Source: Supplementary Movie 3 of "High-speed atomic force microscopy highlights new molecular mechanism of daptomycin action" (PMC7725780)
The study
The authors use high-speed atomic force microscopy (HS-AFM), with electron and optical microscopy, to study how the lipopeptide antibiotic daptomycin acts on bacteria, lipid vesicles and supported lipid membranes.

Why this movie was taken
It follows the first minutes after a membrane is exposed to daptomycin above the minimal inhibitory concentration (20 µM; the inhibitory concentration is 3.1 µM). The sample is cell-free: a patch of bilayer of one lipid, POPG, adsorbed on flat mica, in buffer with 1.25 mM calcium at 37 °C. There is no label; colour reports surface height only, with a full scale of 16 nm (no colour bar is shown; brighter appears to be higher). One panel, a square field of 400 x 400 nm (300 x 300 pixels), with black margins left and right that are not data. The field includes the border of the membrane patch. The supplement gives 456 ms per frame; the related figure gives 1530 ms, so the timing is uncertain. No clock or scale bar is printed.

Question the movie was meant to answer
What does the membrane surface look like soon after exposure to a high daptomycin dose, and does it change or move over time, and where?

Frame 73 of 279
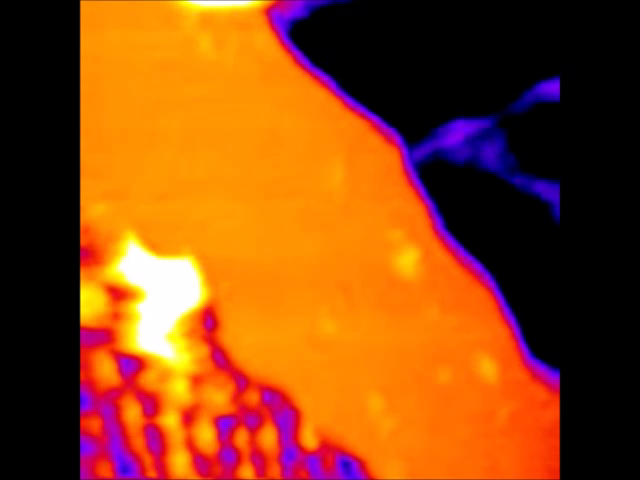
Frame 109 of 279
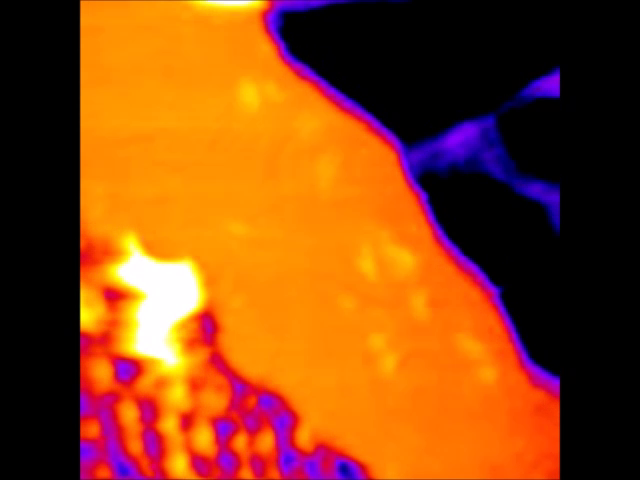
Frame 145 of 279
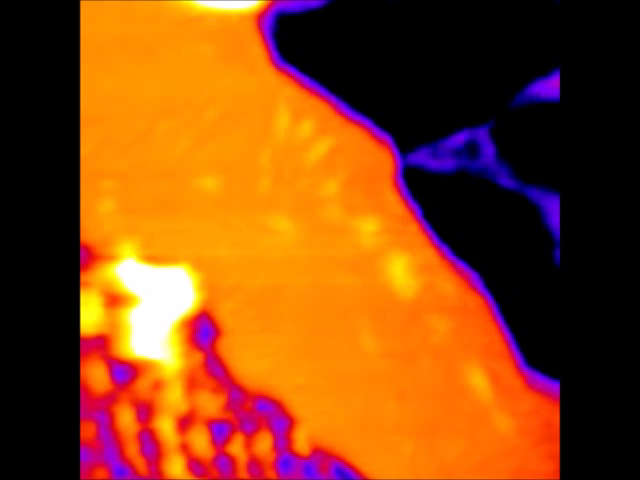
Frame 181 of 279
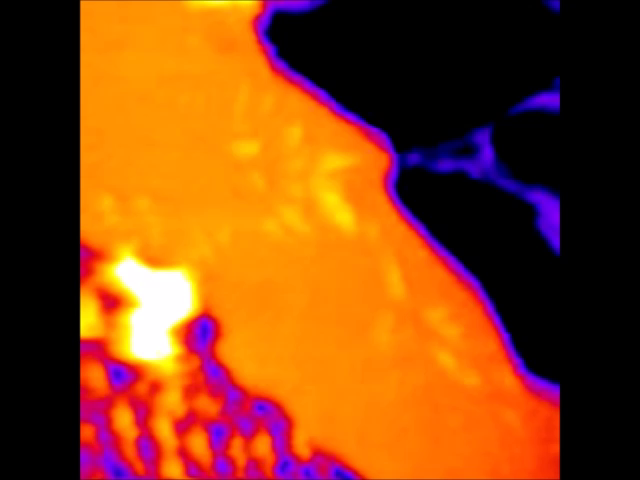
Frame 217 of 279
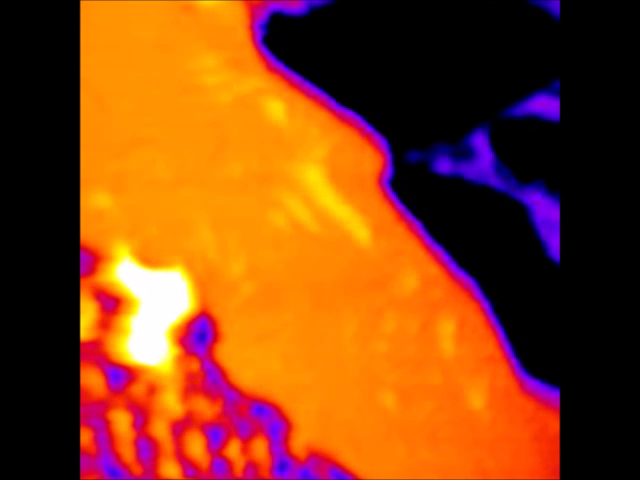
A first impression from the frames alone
Four distant parts of the membrane change within the same short window, as if mechanically coupled. Seen: around frames 135-158 the round bumps become elongated ripples, a hole opens in the strand (faint at 135, clear at 145), the border below the attachment starts to retreat, and the narrow pit beside the tall mass rounds out and deepens (142 onward). The pit lies roughly 200 nm from the strand. Inference: a fluid sheet transmits tension changes quickly, so one stress change, such as a new pull at the strand or a loss of lipid from the folded phase, could drive all four. Chance overlap or a change in tip force could also do it. The notes describe these events separately and not as one switch.

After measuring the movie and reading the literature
Membrane changes overlap, but no common switch shown
Four parts of one daptomycin-treated membrane change in overlapping periods, but gradually and from different starting times, so one recording does not show that a single mechanical event drives them all.

A sheet of POPG on mica, minutes after a high dose of daptomycin, rearranges at several places. The reader named four and suggested one mechanical switch. All 4 of 4 changes are present in this one movie. A single switch is not shown.

First, the evidence against my reading. A joint clustering test, run at review, found the reader's four series changing together more than shifted series do, p 0.025, peak near frame 140; with ripple count instead of elongation, p 0.054. Because the sites were picked for seeming to coincide, this is suggestive at most. Repeats and a force log, which the claim needs, are not available: 0 of 3 other movies shows this condition.

Each scan occupies three frames, leaving 93 scans. After drift correction, the pit widens and deepens from about frame 104 (92-115) to 173, its plateau edge receding 5-6 nm. The border below the strand retreats about 13 nm from 122 (119-128) to 182. Thus 2 of 4 changes can be dated; both begin before frame 127 and both are long ramps. The hole flickers, first clear at 134-146. Elongation climbs without a datable start, though bump count rises from about 104. Between 27% and 58% of each net change falls in frames 127-158.

The movie offers a partial internal test. At frames 236-269, after the strand has separated, the border at its old attachment retreats about 31 nm. The pit does not speed up (0.0158 +/- 0.0102 nm per frame, 0.0169 before), although it may by then be at the limit the tip can reach. The hole does deepen, so strand and border may be linked. Other border sections retreat at other times, so many windows contain an event.

Pit and border rates overlap (r about 0.7), but that pair alone is not significant (p 0.11-0.14). Edge measures chosen from many reach p 0.02-0.04. A slow shared loss of lipid remains possible, yet most of the plateau edge along the cubic phase does not recede. A force change is unlikely, since plateau height shows no step, but is not excluded.

The source paper already proposes flow from cubic phase through ripples to strand, and its Fig. 6b shows the opened strand and kinked border; Fig. 8 and Supplementary Figs. 3-4 add no timing. What is seen is overlapping, staggered change. Its cause, including whether the sites are independent, is untested. I score the single switch as not real on present evidence.

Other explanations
A. One tension or stress switch driving all four sites (about 8%). For: joint test p 0.025/0.054. Against: no step, staggered onsets, pit leads border, elongation without change point, no pit acceleration in the late retreat. Free bilayers equalise tension in milliseconds, but supported bilayers can hold gradients through friction.
B. A slow shared material loss or flow linking some sites, chiefly pit and border (about 22%). For: they lie on opposite sides of the same sheet, overlap in time, r 0.65-0.76; the authors infer flow across these regions. Against: pit-border alone p 0.138; best lag 4 scans; plateau edge at 10 of 11 other traced rows along the cubic phase (348-456 plus 336) does not recede consistently and mostly moves the other way (row 432 unreliable); one movie.
C. Tip, force or feedback change (about 5%). For: widening lets the tip go deeper, so 3 nm is not pure depth. Against: plateau height 10.1-11.0 nm with no step; net valleys drop only about 0.3 nm with undatable onset; border rows 286-334 creep steadily. No force log, so not excluded.
D. Drift: the movements remain after correction, and the two plateau sides move toward each other; rejected as the cause.

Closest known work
PMC7725780 (opened; nearest): same movie, flow from cubic phase to strand by flux continuity. Left as new: only the timing and sizes of pit widening and border retreat, in one movie; not a mechanism.
PMC13217610 (opened): supported membranes reshaping into tubes through tension and lipid exchange with the sheet; other lipids, larger scale, no antibiotic.
PMC12735085 (opened): Pep-1 erodes bilayer patch edges under AFM; other peptide and lipids.
PMC12657936 (opened): tension is fast in free bilayers, but gradients persist in supported ones.

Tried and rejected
First registration call failed on a library argument and was rerun. Saturated-mass centroid not used for drift. Fixed-height hole count failed when strand arms fell below threshold, replaced by local depth. Summed ripple area and height spread alternate between scans and were not used. Ramp fits for border rows 40, 80 and 260, elongation and net height gave unstable onsets. Left-edge tracer unreliable at row 432. My earlier claim that 27-45% of change lies in the window omitted pit area (58%) and elongation (48%); corrected here. The joint test was run only at review, after sites and reading were fixed; its result went against me and is reported first.

